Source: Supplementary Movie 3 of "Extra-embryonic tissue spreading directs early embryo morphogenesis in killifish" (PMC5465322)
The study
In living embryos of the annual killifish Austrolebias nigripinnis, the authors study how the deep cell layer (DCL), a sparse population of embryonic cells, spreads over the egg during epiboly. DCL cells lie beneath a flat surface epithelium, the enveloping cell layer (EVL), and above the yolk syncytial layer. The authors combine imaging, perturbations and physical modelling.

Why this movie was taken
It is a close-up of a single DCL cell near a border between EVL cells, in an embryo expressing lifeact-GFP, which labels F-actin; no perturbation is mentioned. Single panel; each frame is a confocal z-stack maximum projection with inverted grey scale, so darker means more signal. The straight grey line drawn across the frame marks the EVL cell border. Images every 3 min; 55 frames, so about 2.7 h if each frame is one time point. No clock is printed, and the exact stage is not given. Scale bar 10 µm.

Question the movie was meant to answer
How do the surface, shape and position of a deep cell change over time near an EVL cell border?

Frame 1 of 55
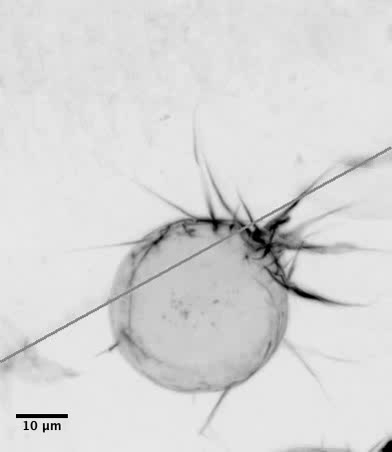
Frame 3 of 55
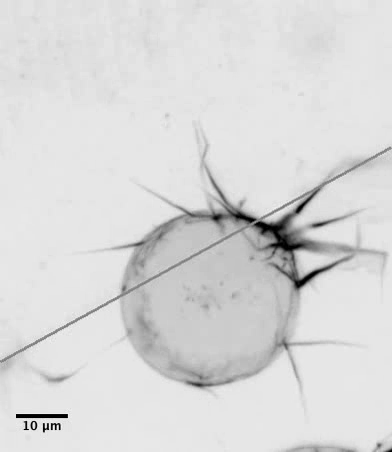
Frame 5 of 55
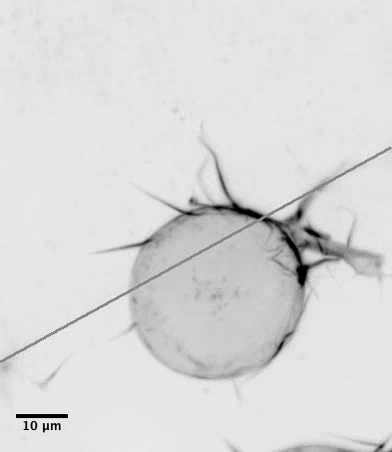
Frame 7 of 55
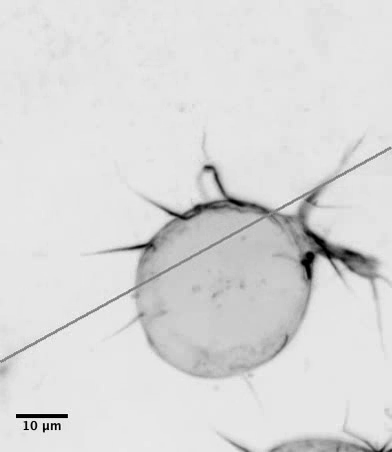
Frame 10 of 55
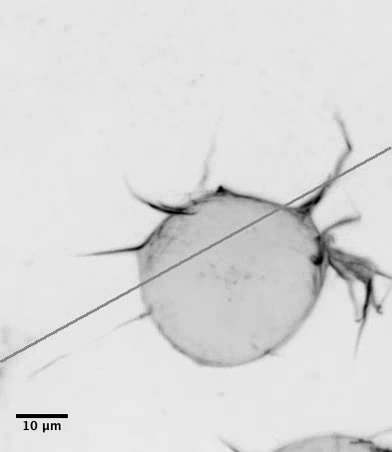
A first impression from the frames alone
The body travels while its spike array is being dismantled, not when the array is largest. Frames: in all three episodes travel overlaps collapse of the front. In frames 1-5 the body moves as the spikes shorten and kink. In 13-17 the second array is large and straight while the body moves only about 1.5 µm per 6 min; the fastest withdrawal (about 6 µm in 9 min) comes at 24-27, when spikes are hooked, knotted and merged into a compact pocket. In 42-46 the cell moves 5-6 µm while one of its two spike clusters folds into a knot. Inference: the cycle may be cast, then catch and reel. Many spikes explore, a few become clutched, and contraction that moves the body also buckles or reels in the rest. Spike number would then be a poor predictor of speed.

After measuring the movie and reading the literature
Cell's fastest move once followed its longest spikes
In one killifish embryo cell, one of three bouts of movement was fastest about 12 minutes after the actin spikes were longest, while they were folding and shortening, but in the other two bouts speed and spike length peaked within one frame (3 minutes) of each other, so the proposed rule that cells travel while dismantling their spikes does not hold.

The claimed rule came out against in the tests I could run, and its mechanism could not be tested: the movie is a flat actin projection of one cell, without myosin, adhesion or force data.

A deep cell beneath the egg's surface layer makes bouts of long actin spikes and shifts position. The first reader proposed that in all three bouts the body travels while its spikes are being dismantled, and suggested a cast, catch and reel cycle. I segmented body and spikes and tracked interior granules.

The order is clear in 1 of 3 bouts. In the second, spike length peaks near frame 21 and speed near frame 25, when spikes are hooked and merging; the body moves 5.5 µm in 9 min over frames 24-27. Even there, the body moved 5.7 µm at 16-22 while the array grew and peaked. In the first bout the cell slows from about 0.4 to under 0.2 µm/min as spikes shorten, though the movie may start after the true spike peak. In the third, the peaks are one frame apart. A later 5 µm move, 46-51, has almost no spikes.

The share of path covered while spikes shorten barely exceeds the share of time (0.41/0.40, 0.72/0.65, 0.82/0.75). The body-speed difference is compatible with chance (p = 0.13) and vanishes with granules. The negative link between body speed and length change (-0.42) favours the reader, but granules give -0.02.

Collapse is not tied to travel. The right bundle knots while the cell turns away, and spikes shorten in 2 of 2 slow Rac1-T17N cells, with imperfect outlines. During the fastest move the cell goes 35-46° off the left knot, which moves with the edge. Movie 6 shows no rise in speed during shortening, but its spike measure is poor.

What survives is narrow: in this cell, motion lies roughly along the spike front (cosine 0.78 at the same frame, 0.84 two frames later; no chance test), and in three of four moves speed peaks one to four frames after spike length. Cause is inferred. The source caption already says protrusions anticipate direction (Fig. 6f); I saw no plot of speed against spike collapse. In melanoma cells, displacement bursts late in protrusion and continues in retraction. The general point is therefore already known; a delayed pull-in phase rests on one bout of one cell.

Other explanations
1) Cast, catch and reel, with contraction buckling the other spikes (about 0.1). Needs myosin, adhesion and cutting tests; none can be run here. For: bout 2 timing; at 27-30 the dense knot shifts 2.4 µm in x while the left edge advances 3.9 µm. Against: at 23-27 the knot moves with the edge (x 25.8 to 20.8; edge 24.2 to 20.6), so it is not a fixed anchor; motion is at 120° and the knot at about 155-166°, 35-46° off; the right bundle knots and vanishes as the body turns away; bout 1 slows as spikes shorten.
2) The advancing body simply covers fixed spikes (contributor, about 0.3, not exclusive). For: edge advances 5.5 µm at 23-27. Against as sole cause: hooks and folding are visible.
3) Release of the rear (contributor, about 0.2, not exclusive). For: rear 6.9, front 5.5 µm at 23-27. Against: front 5.2, rear 2.4 µm at 27-31; equal at 41-44.
4) Drift or drag by the overlying layer (under 0.1). The border is a drawn line, so drift was not measured. Against: faint border signal stays near it by eye.
5) Spike shortening independent of travel (about 0.4, not exclusive). For: it occurs in 2 of 2 slow Rac1-T17N cells. Against: perturbed cells, imperfect outlines.

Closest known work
PMC2910478 (opened, passages read), nearest: in B16F1 melanoma cells nuclear speed is 0.5 µm/min during protrusion, bursts to 1.9 µm/min late as filopodia project, and continues at 0.8 µm/min as the edge retracts; retraction alone is said to move the body. Same: displacement late in and after protrusion. Differs: cultured lamellipodial cells, filopodia still growing during retraction. Left as new: only the same order in one bout of one killifish deep cell in the embryo.
PMC5010735 (opened, passages): zebrafish progenitors alternate runs with actin-rich protrusions and tumbles with blebs; no collapse timing in passages read.
PMC8960877 (opened, passages): filopodia buckle, coil, shorten and pull, attributed to twist.
PMC4749554 (opened, passages): stepwise protrusion then tail retraction in cancer cells.
PMC7862658, PMC2994655, PMC4301650: abstracts only.

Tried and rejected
First body mask filled loops between spikes and gave false jumps; replaced. Raw length-speed correlation (rho 0.23 body, 0.42 granules) has circular-shift p 0.00 but only about three bouts and a broad lag function, so not used as proof. Straightness and dense-actin indices gave nothing and were not validated on a known hooked set. Movie 6 spike length unreliable. In Movie 4, speed against length rho 0.09 and 0.21; outline errors at frames 7 and 29. Literature searches cover titles and abstracts of open papers only.

